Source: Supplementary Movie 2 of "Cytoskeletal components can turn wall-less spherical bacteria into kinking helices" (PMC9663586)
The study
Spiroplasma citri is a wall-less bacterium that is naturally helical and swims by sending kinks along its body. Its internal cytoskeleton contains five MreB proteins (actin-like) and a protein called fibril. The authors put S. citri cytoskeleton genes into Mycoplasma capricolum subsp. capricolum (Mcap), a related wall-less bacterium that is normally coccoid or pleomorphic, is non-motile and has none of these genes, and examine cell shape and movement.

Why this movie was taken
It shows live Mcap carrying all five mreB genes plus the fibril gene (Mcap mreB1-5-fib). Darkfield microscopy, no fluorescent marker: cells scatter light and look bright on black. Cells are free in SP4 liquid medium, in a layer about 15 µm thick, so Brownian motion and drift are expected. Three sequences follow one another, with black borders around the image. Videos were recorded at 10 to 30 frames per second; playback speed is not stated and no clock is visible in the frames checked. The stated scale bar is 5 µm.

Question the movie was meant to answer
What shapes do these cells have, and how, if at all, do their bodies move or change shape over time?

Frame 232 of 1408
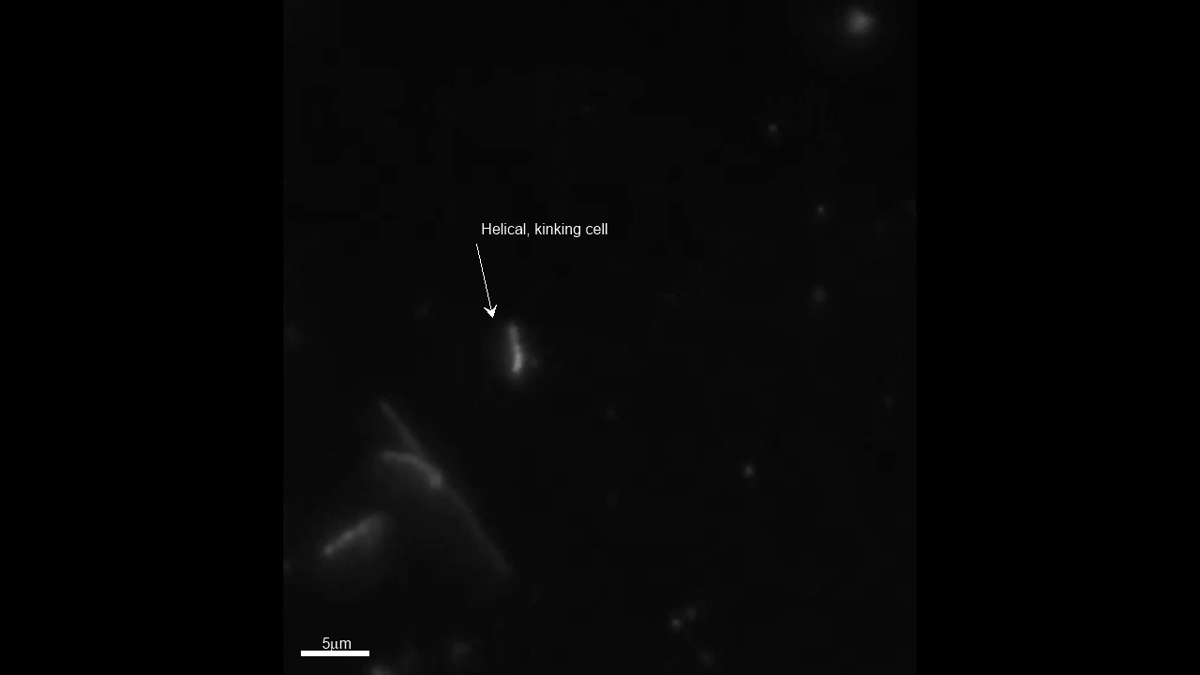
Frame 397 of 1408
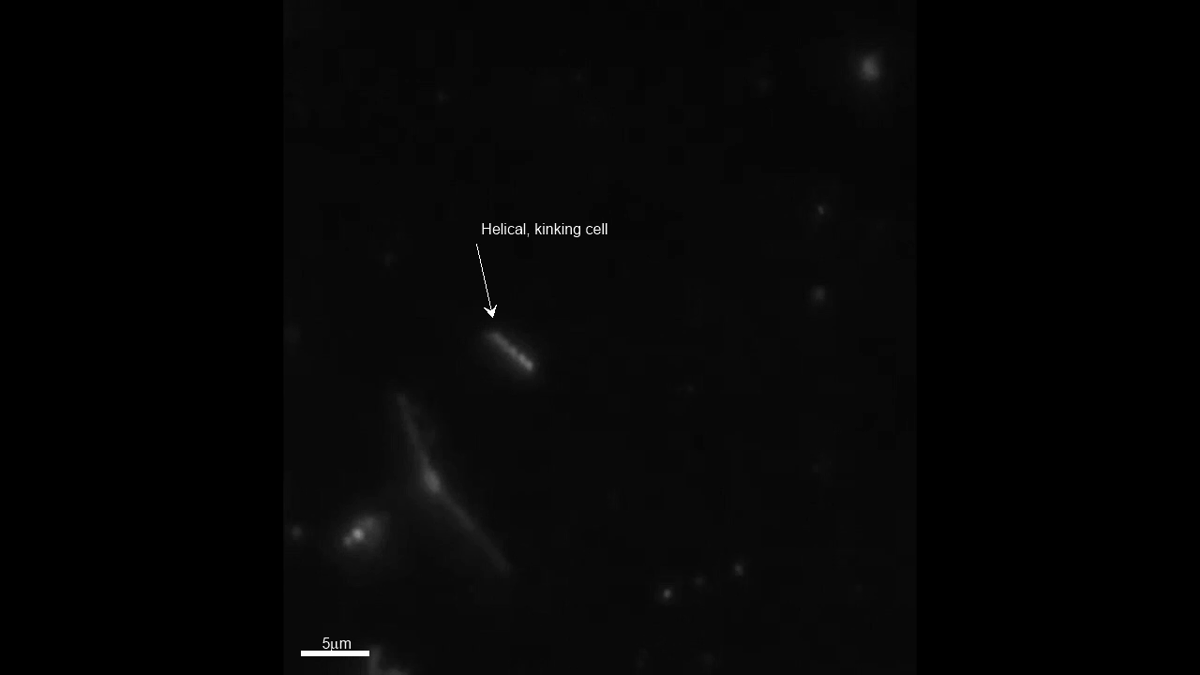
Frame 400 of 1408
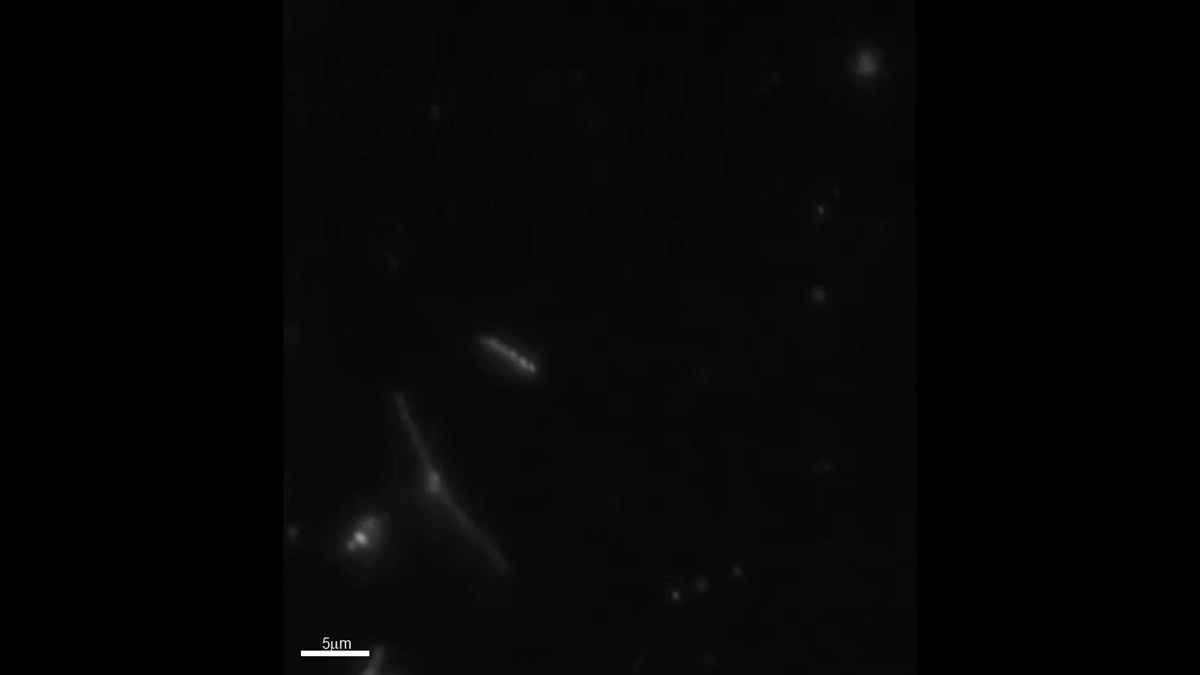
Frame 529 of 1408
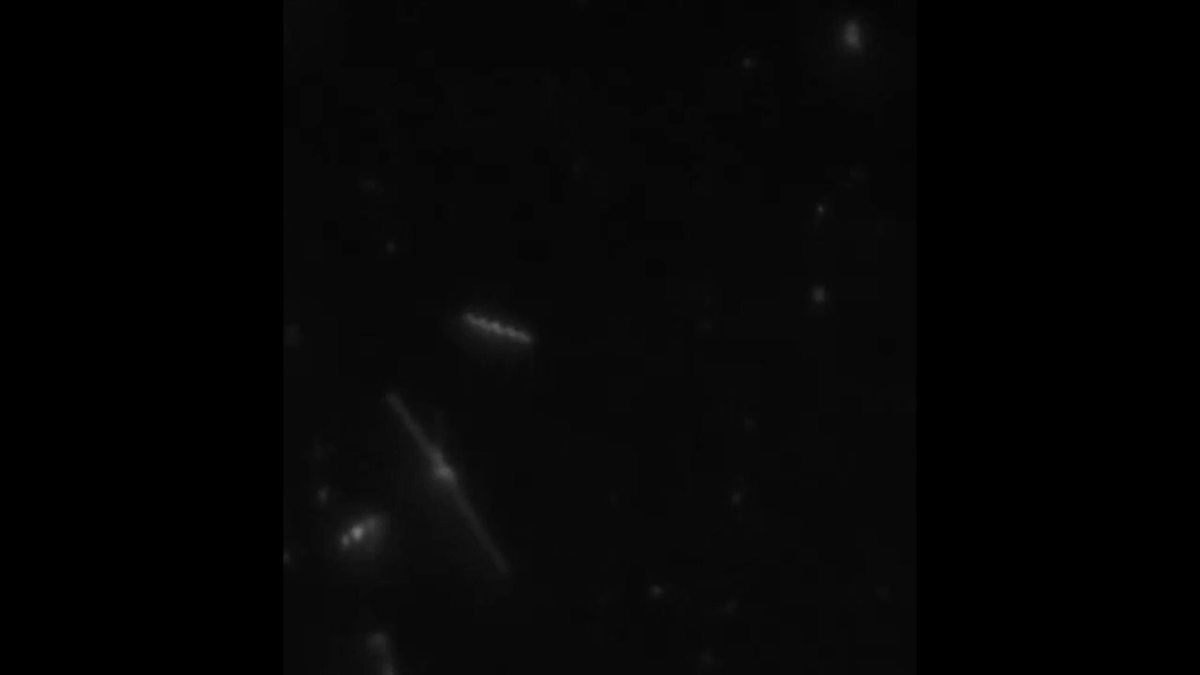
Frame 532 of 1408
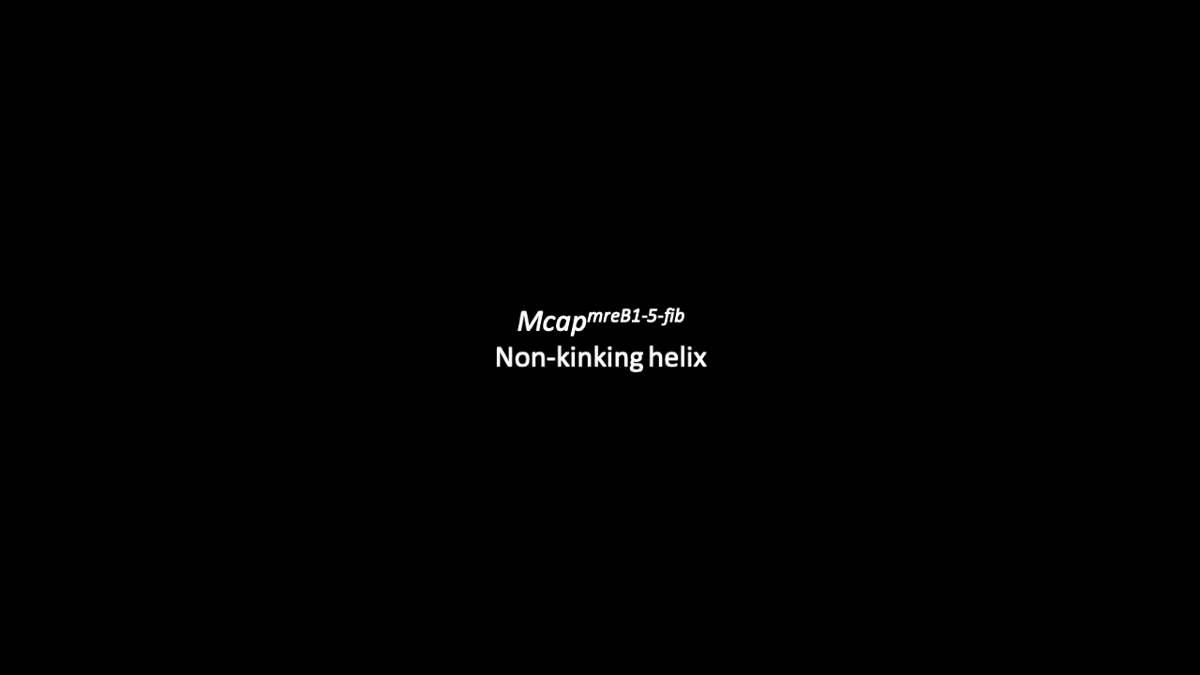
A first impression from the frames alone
Kinks enter at one end and cross the coil in order, twice in succession from the same end. Seen: the sharp corner forms near one tip, passes mid-body and nears the other end, while coils survive on both sides (457-469 and 502-508; an earlier pair at 136-142 and 172-178 also shares a starting end, although the second of that pair is lost to tilt). Known: in Spiroplasma, kinks usually start at the front and travel backward. Inference: five MreBs plus fibril may supply propagation and also a preferred starting end, in a host with none of the dedicated Spiroplasma tip machinery supplied on purpose. Polarity is uncertain because tilt hides which end is which between the pairs.

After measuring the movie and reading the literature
Bends cross one cell; fixed front not shown
In one mycoplasma cell given Spiroplasma skeleton genes, five sharp bends formed off-centre and moved along the coil (three of them most of the way), and twice two in a row came from the same end, but a fixed "front" end is not shown.

What cannot be claimed comes first. A preferred starting end needs many pole-marked cells at full frame rate; this movie has one such cell, seen here every third frame. The directional test I ran on the other two movies gave no usable answer, and following the ends through the whole sequence came out against one fixed end.

Native Spiroplasma swims by sending a handedness switch, seen as a kink, from its tapered front rearward. The source paper put cytoskeletal genes into a mycoplasma without that tip. The first reader saw kinks cross one cell in order, twice in succession from the same end.

The travelling bends are there. I found five straight-bent-straight events in the cell, one (310-322) missed by the first reader. In three of five the corner is followed into the far third: .18/.45/.97, .20/.56 then the far tip by eye, and .35/.53/.79 of the body. In the other two it reaches .57 and .63 and then appears to step back while the cell tilts, so their arrival is unseen. A matched bend detector flags 8 of 10 kink frames, chosen by eye beforehand, none of 16 straight frames of the same cell, and 1 of 30 frames of the non-kinking helix. A simpler angle measure did not separate every event from that control.

Polarity is weaker. Both close pairs start from the same end, but two of two happens by chance one time in four. Carried through the whole clip, the starts read A, A, A, B, B; the long links cross strongly foreshortened frames and are inference. All five first corners lie within 35% of a tip, but naming the nearer tip as the start makes this partly automatic (p=.17). Three show the fold at the tip itself.

The paper already reports propagation, with speeds near those of S. citri, and irregular initiation. It saw no polarisation by cryo-EM and did not detect MreB3 or MreB4, so crediting five MreBs goes too far. It suggests the missing dumbbell core may be needed to place the first kink at the extremity. All five main figures were viewed; none scores the starting end. Native kinks are reported to come in pairs, and a related synthetic cell also switches without a tapered pole.

What is left as new is small: the starting ends of five kinks in one cell. The cause, energy use, handedness change and the role of any protein are untested here. Verdict: propagation confirmed and already published; same-end pairs 2 of 2, not significant; a fixed front is not supported.

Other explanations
1) Stable preferred starting pole (first reader's inference). For: 2/2 close pairs agree. Against: tracked order A,A,A,B,B (weak long links); p=.25; no polarisation by cryo-EM in the paper. About 15%.
2) Random end at each kink. For: both ends appear used; 2/2 agreement is compatible. Against: nothing decisive. About 40%.
3) Short-lived same-end pairing, like the kink pairs reported for S. citri/S. melliferum. For: pair spacing 36-45 movie frames versus gaps of 138-147. Against: n=2, helicity restoration not measured, kinks may be missed during tilt at 181-217, and the paper calls initiation irregular. About 40%.
(1-3 concern the choice of end; the remainder is undecided.)
4) Rigid bent body turning or passive Brownian folding. For: tilt distorts K2 and K3. Against: straight-bent-straight 5/5; non-kinking helix 1/30 hits. About 5% for all events, higher for K2 or K3 alone.
5) Editing artefact: no black or repeated frames among the kept frames of sequence 1; a display contrast change near frame 400 does not touch the events. About 2%.

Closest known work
Nearest: PMC9663586 (opened; the source): same strain and same movie, propagation and speed reported, irregular initiation, dumbbell suggested to place the first kink. What is left as new: the starting end of five successive kinks in one cell, same within 2/2 close pairs and apparently not constant overall.
PMC9710875 (part opened): syn3B with seven S. eriocheiris genes; travelling helicity switches, no tapered pole or dumbbell, little continuity; starting end not analysed in the part read.
PMC13310577 (passages): syn3B with MreB4+MreB5, kink traveling along the body; no start-end counts in those passages.
PMC5289999 (passages): native S. eriocheiris swims tip-first, kink front to back, with reversals.
PMC6244147 (passages): kinks come in pairs, the second restoring helicity; occasional backward events.
PMC8432965 (passages): review; handedness reverses from the tapered end; the dumbbell may trigger it.
PMC13310574 (passages): the dumbbell and/or sheet asymmetry could break symmetry.
PMC7099143 could not be opened.

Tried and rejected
Against or inconclusive: whole-sequence end tracking gave A,A,A,B,B, against a fixed end. Movie 3 curvature kymograph from the blob-marked end: no clear direction at 6-frame sampling. S. citri positive control: interval excludes zero at lag 2 only (-2.7, CI -5.3 to -0.4), not at lags 1 or 3, so the method is not validated. Sequence 2 kymograph kept 6 usable frames, discarded. Trace angle alone does not separate K4 and K5 from the control. Two-segment fit folds back on straight frames (angles >145 deg); excluded by the rule used in a check. The corner moves backward at 178 and 319. Possible sixth event at 328-334 (58 deg at 331), too foreshortened to assign a direction. First tracer failed and first crops missed the cell. Handedness and absolute speed not measured (playback rate unknown).

